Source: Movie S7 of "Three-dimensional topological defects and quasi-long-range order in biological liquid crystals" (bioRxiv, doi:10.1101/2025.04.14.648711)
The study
The authors ask whether gliomas (brain tumours) are random accumulations of cells or have large-scale order. They analyse cell orientation in mouse and human tumour tissue, and in flat cultures of mouse glioma cells.

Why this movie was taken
It is one of the time-lapse movies of the flat culture made with an apoptosis marker. The cells are adherent mouse NPA glioma cells (shp53, NRAS-G12V, shAtrx) on a surface coated with poly-D-lysine and laminin. Green is GFP, carried by the glioma cells. Red is NucView 530, a caspase-3 reporter that marks apoptotic cells; red over green can look orange or yellow. Single merged panel, confocal, 20x objective; the methods describe imaging as 3×3 tiles. The movie covers about 70 h in 90 frames, so roughly 47 min per frame if evenly spaced. No clock or scale bar is visible in the frames supplied.

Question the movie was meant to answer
How are the cells oriented and arranged across the field over time, and where and when does the apoptosis signal appear relative to that arrangement?

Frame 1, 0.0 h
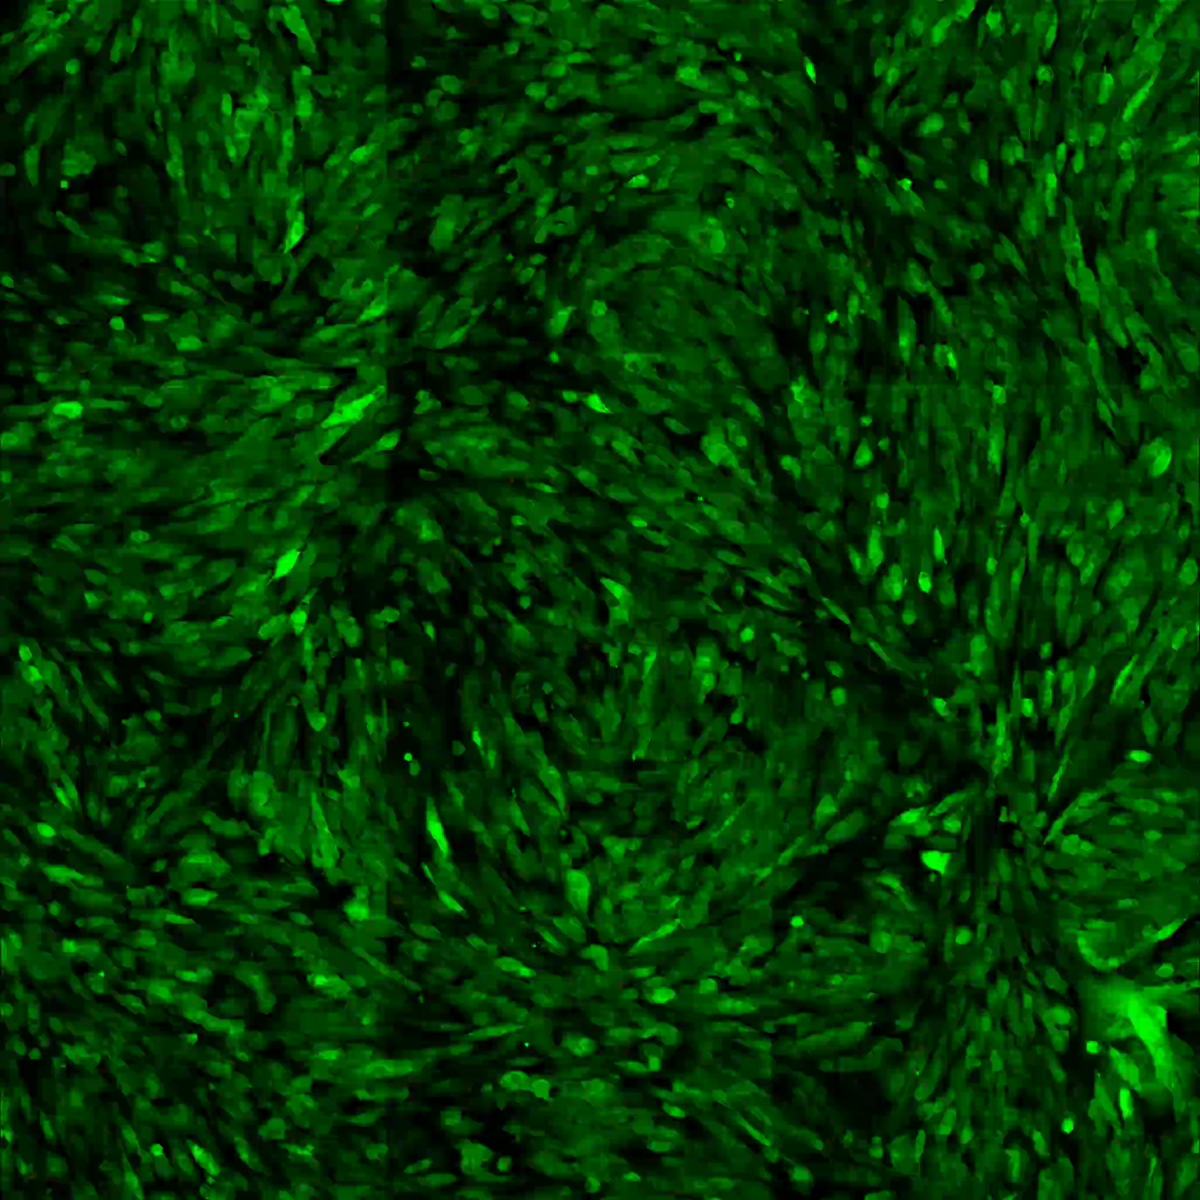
These NPA glioma cells, driven by p53 loss, activated NRAS and ATRX knockdown, form a nearly confluent sheet on laminin and poly-D-lysine, where integrins grip the laminin and actomyosin stretches many cells into spindles. Elongated cells that crowd together tend to line up with their neighbours, as in other dense cultures of spindle-shaped cells, because contact and steric exclusion penalise crossing at an angle. Alignment then spreads over many cell lengths, and where domains of different direction meet, the order must break into topological defects.

The sheet already has this order at the start: GFP outlines streams of parallel cells that bend around broad arcs in the centre, and several streams converge in fan-like junctions, one of them in the close-up. Rounder cells are scattered among the spindles; they could be dividing, loosely attached or seen end-on. One large, very bright patch is probably a spread cell or a small clump with high GFP.

NucView 530 becomes fluorescent on DNA once active caspase-3 cleaves it. Almost none is visible, so few cells are executing apoptosis yet. The experiment can now test whether death later arises at random or favours junctions, gaps or crowded streams. A still frame cannot show which way cells move.

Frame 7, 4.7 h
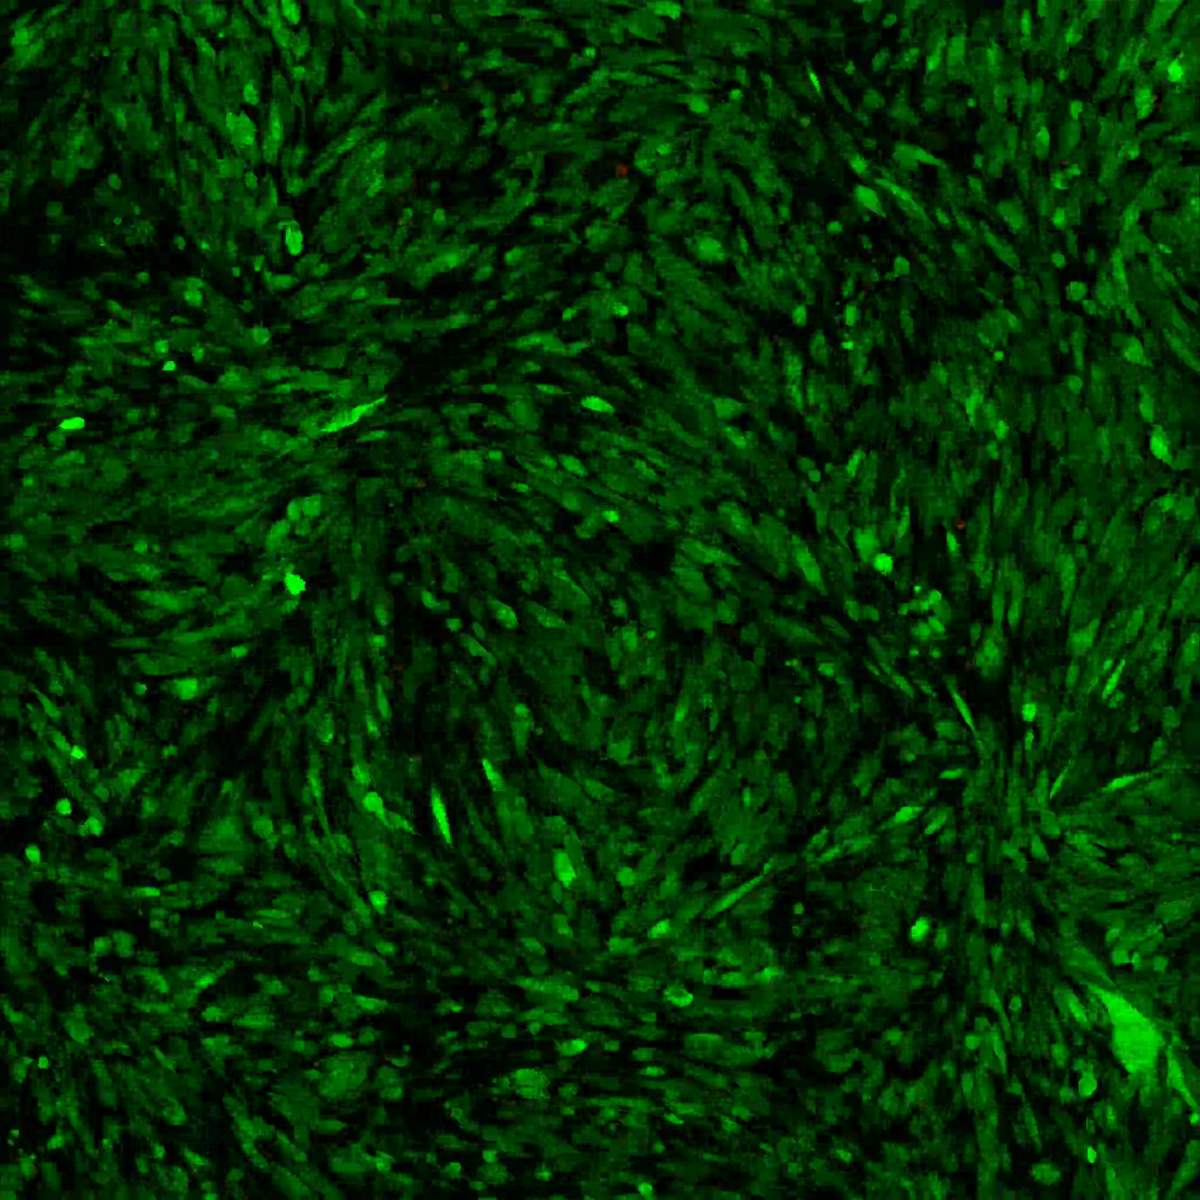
The cells keep remodelling and moving inside an orientation pattern that barely changes: the arcs and the fan-like junction persist while cells within them shift, and local direction turns by a median of only about 6°. Order therefore seems to belong to the population, with each cell probably being re-steered by its neighbours. One bright cell beside the junction crawls a few cell widths away, stretches into a thin spindle by about 2 h, then stops and rounds up from about 3 h. It may be entering mitosis or losing adhesion, and no division is seen.

The large bright patch loses its diffuse edges and becomes a sharper, tapered wedge. Actomyosin retraction of a spread cell or clump could do this, but the whole sheet sharpens and dims over the same hours, so part of the change may be focus.

NucView 530 remains rare: a few faint spots lie scattered in the upper centre and above the junction, not at its core, so caspase-3 activity shows no clear spatial preference. A new cluster of small, round GFP bodies above the junction could be blebs or fragments of a dying cell, but without clear NucView signal apoptosis is unproven.

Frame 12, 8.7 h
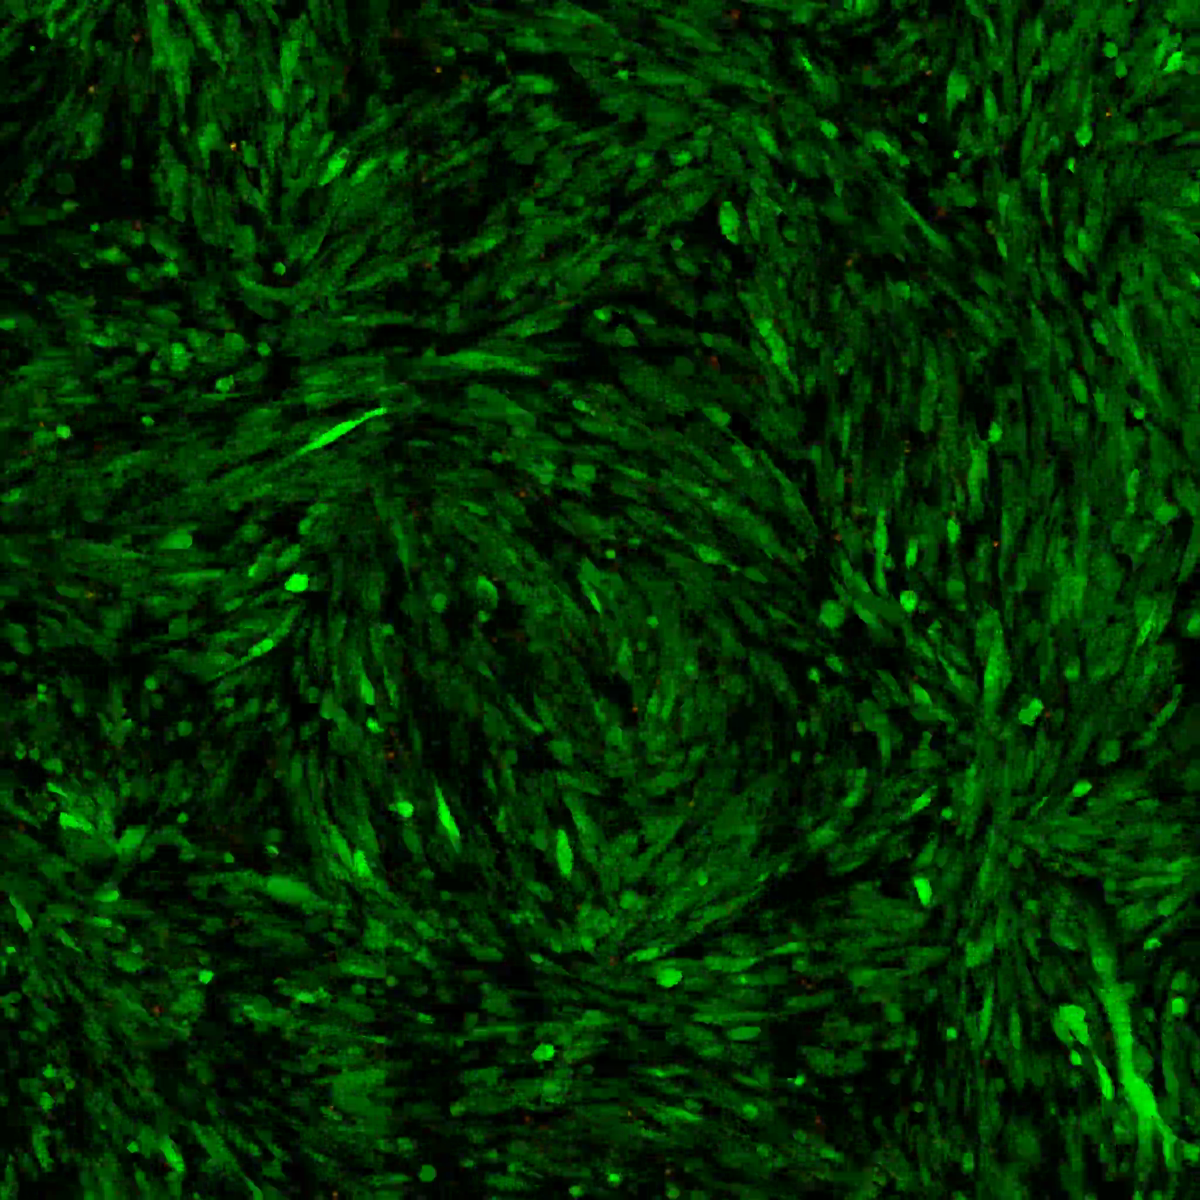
The sheet is strengthening its local alignment without redrawing its large-scale pattern. By 8.7 h the cells around the central whorl look longer and lie more closely parallel, and the fan-like junction persists while cells in it exchange places. Probably cells stretch and slide along their neighbours, making each stream a stronger guide, though a small focus change could sharpen the outlines too.

The large bright patch narrows steadily from a wedge into a long strand along the local stream, consistent with a spread cell or clump contracting sideways while staying anchored at its ends. A bright rounded cell emerges beside it from about 7 h; its origin is unclear.

The rounded cell beside the junction elongates again by 6.3 h and turns upright without dividing, so mitosis now looks unlikely.

Small NucView spots become more numerous from about 7–8 h, scattered through streams and gaps with no obvious focus at the junction. Many are smaller than a cell, perhaps condensed nuclei or apoptotic fragments. The suspected fragments above the junction dispersed without clear NucView signal, leaving their origin unresolved.

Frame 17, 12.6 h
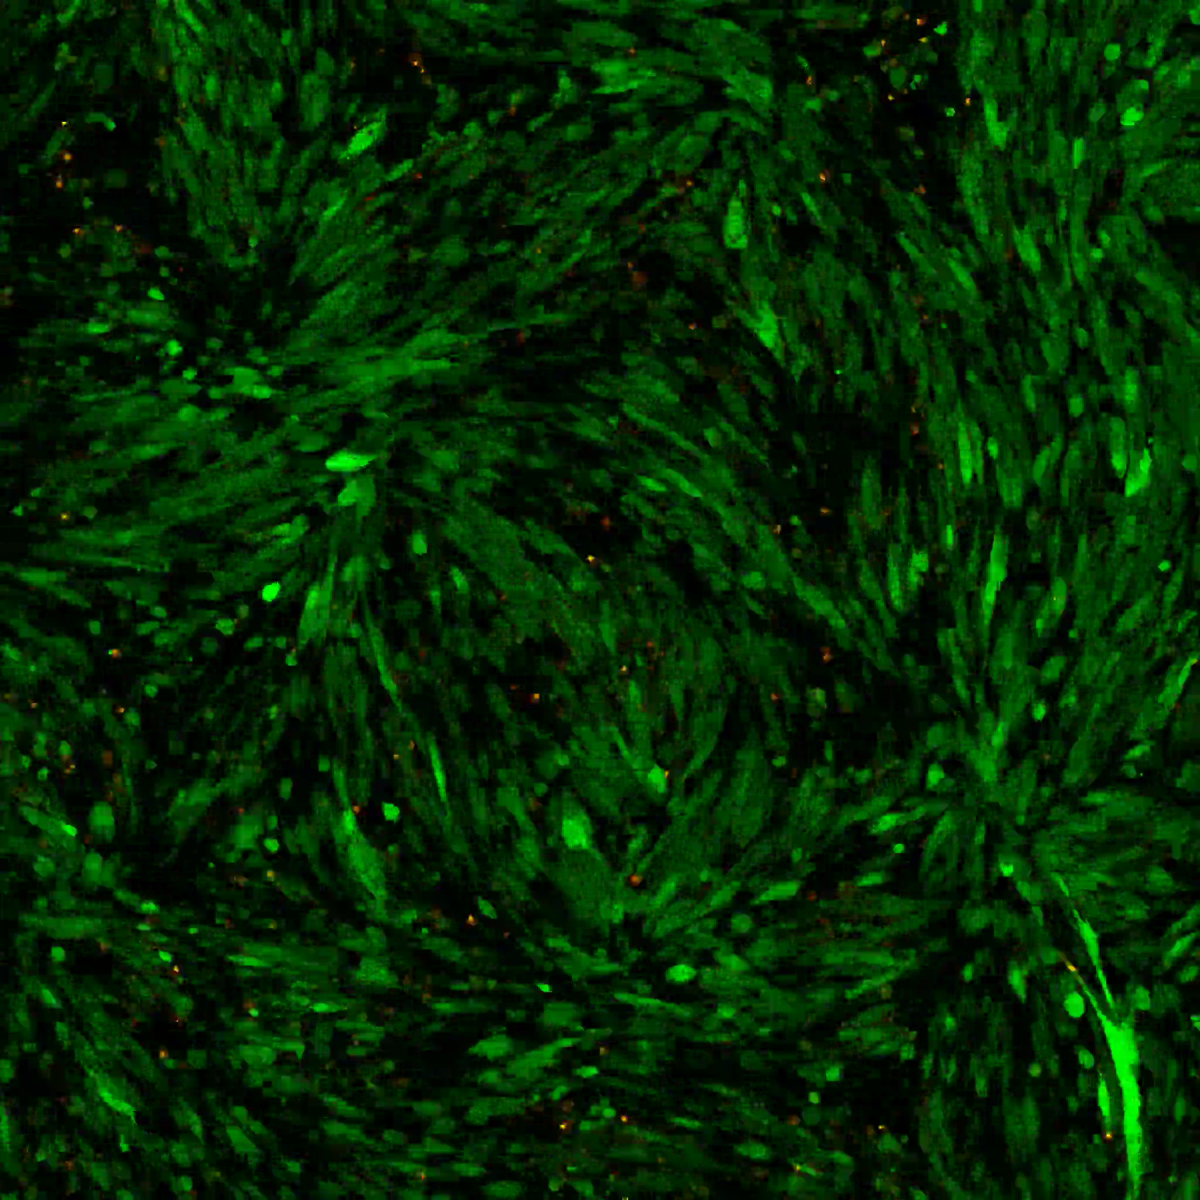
Caspase-3 activity is now rising across the culture. NucView spots increase slowly until about 10 h, then become clearly more numerous and brighter, roughly quadrupling by 12.6 h. Many lie in or beside sparse areas, including two loose clusters near the top of the field, one on each side, which modifies the earlier reading of no spatial preference, although others are scattered through the streams. Dying cells may detach and open gaps, or poorly attached cells in gaps may lose survival signals from the matrix; the order of cause is unresolved. Most spots are smaller than a cell, so they don't give a count of deaths.

The streams look more widely separated, but most of this appears in a single step between 11.0 and 11.8 h, when GFP dims over the whole field at once. That favours a focus or detection change over sudden contraction; slower drawing apart and cell loss may add to it. The fan-like junction becomes more star-like, with cells pointing toward a common core that stays nearly free of NucView.

The bright strand thins and forks at its junction-facing end, while a NucView spot appears on a thin process beside it, suggesting local death or adhering debris.

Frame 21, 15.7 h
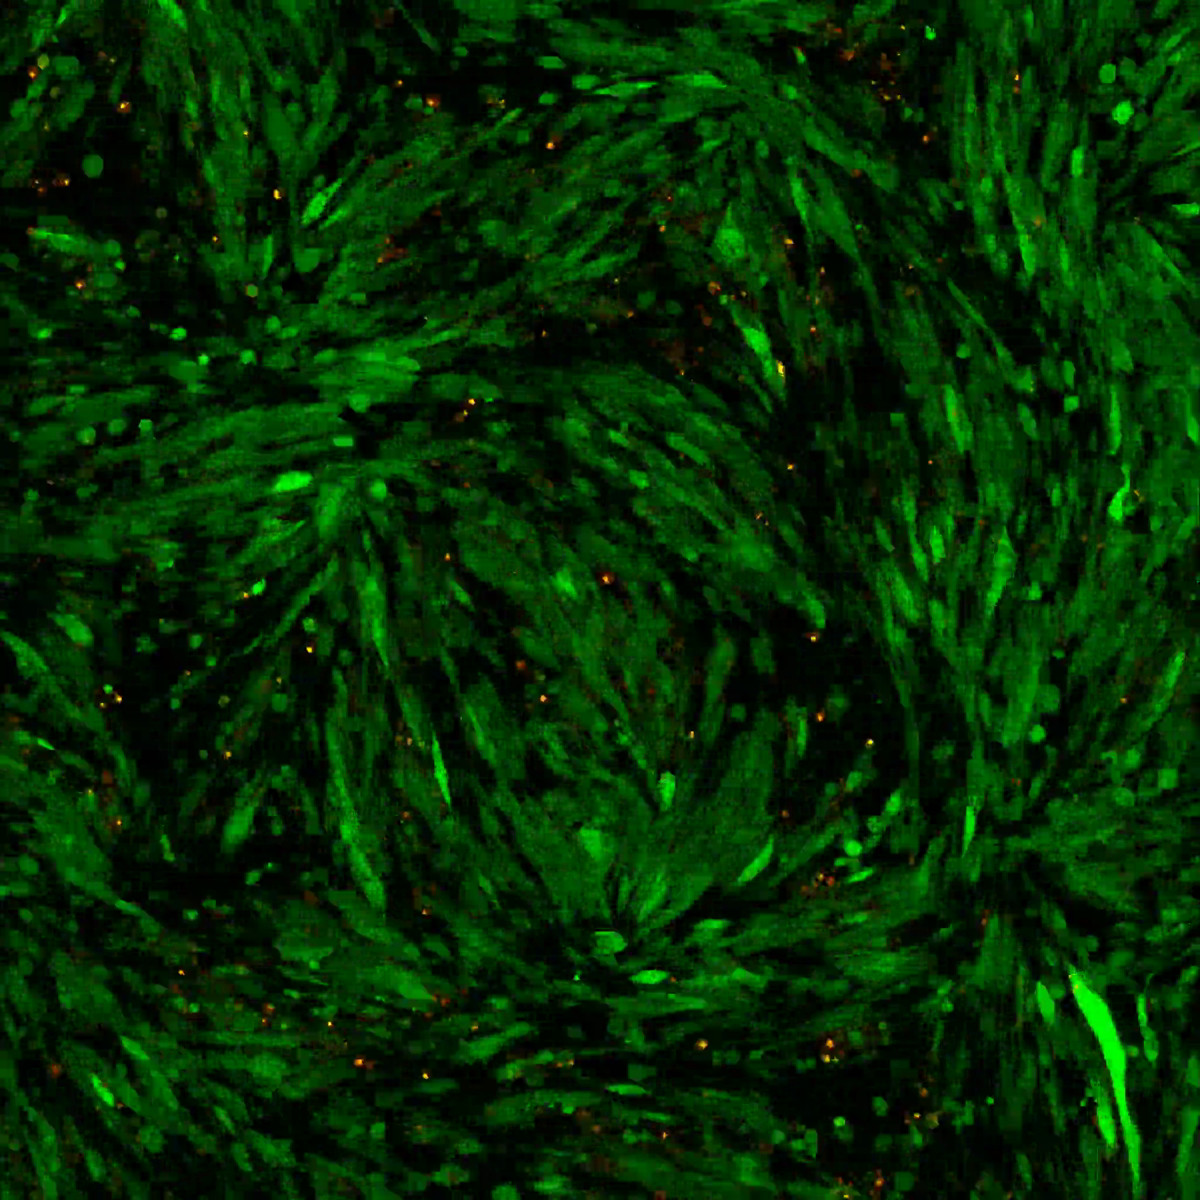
The sheet is consolidating into compact streams while caspase-3 activity spreads, favouring but not confined to their margins. Cells in the central whorl and its neighbours pack into longer, nearly continuous bands, and the gap between the whorl and the stream beside it widens steadily. Contractile pulling and cell-cell cohesion probably drive this, with cell loss contributing. More NucView spots now lie in that gap, near the top of the field and in a newly opened clearing below the whorl. About two in five bright spots sit in the sparsest quarter of the sheet, so most are still outside it. Rounded cells often share these gaps, fitting weakened attachment, but whether detachment precedes caspase activation is unresolved.

The star-like junction loosens: its core darkens and opens on one side by 15.7 h, while arriving cells still point inward. A few weak NucView spots reach its edge, so it is no longer clearly spared.

The bright strand withdraws both prongs by 14.9 h, becoming one blade. The NucView spot rides in with the shortening process and fades at its tip, favouring attached or perhaps engulfed debris over death of that cell.

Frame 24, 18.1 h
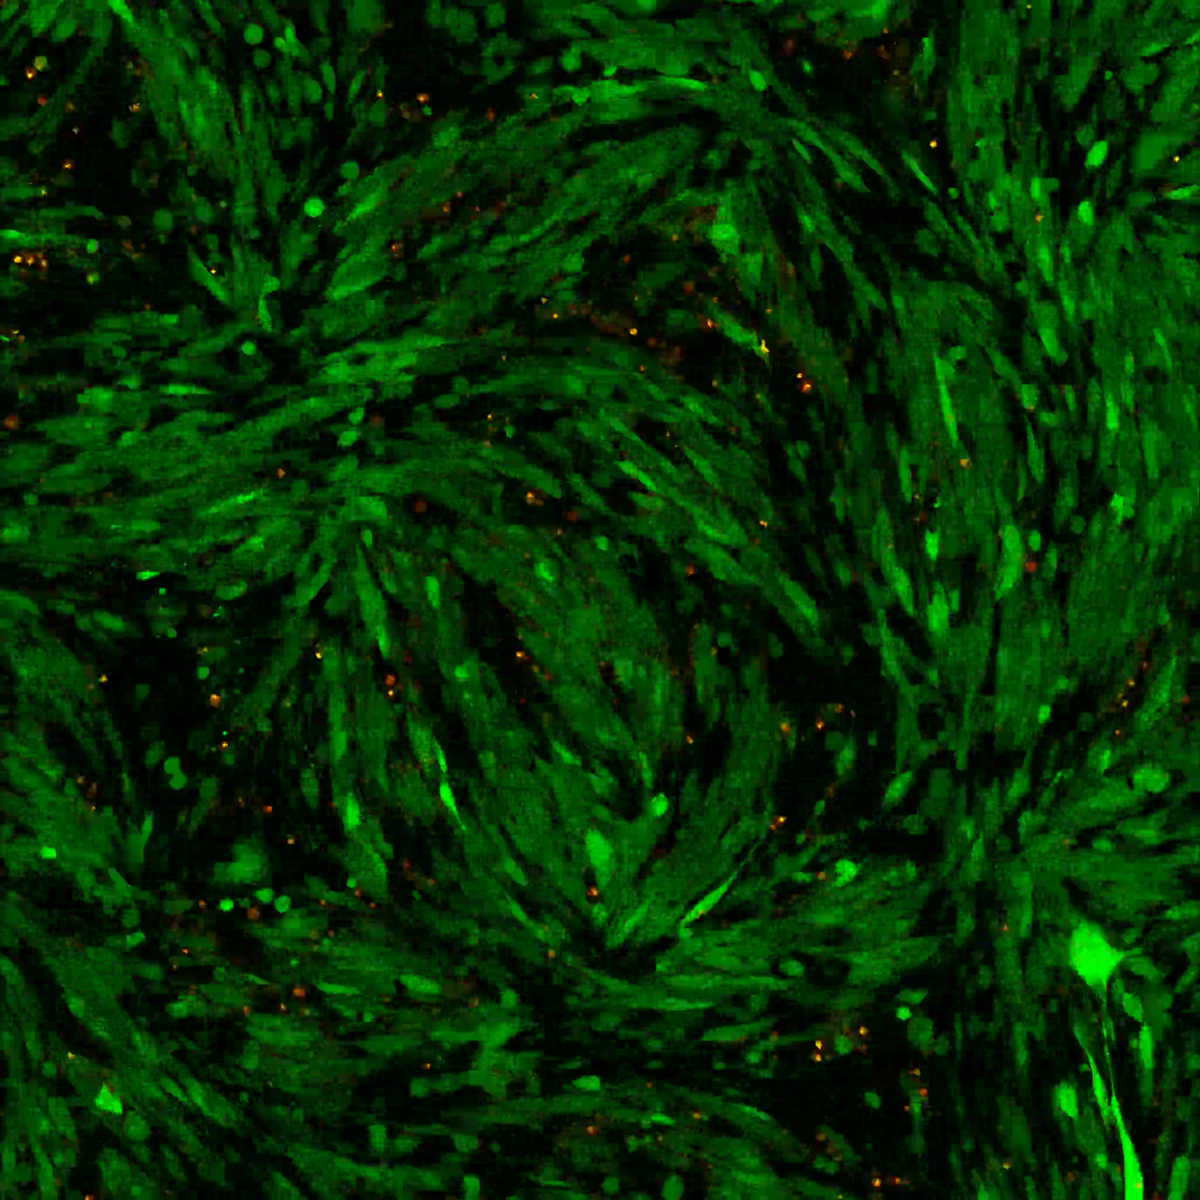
The streams hold their course while the fan-like junction rebuilds itself. Its core is ringed by radiating cells at 16.5 h, then fills as elongated cells occupy it, many in line with the vertical stream. The opening noted at 15.7 h was therefore a passing rearrangement rather than the start of its dissolution. Cell turnover within a stable geometry again suggests that the surrounding streams, not particular cells, maintain the junction.

The bright blade changes fastest. Between 16.5 and 18.1 h its junction-facing end gathers into a broad, angular body, linked by thin processes to a second bright mass farther away. Contraction toward two anchored ends could do this, as could two bright cells pulling apart, but division isn't shown. The rounded end has no clear NucView signal, so its rounding isn't evidence of apoptosis.

NucView spots don't clearly increase overall. Groups persist in the clearing below the whorl and in the gaps around it, suggesting that labelled remnants linger there; persistence doesn't mean new deaths.

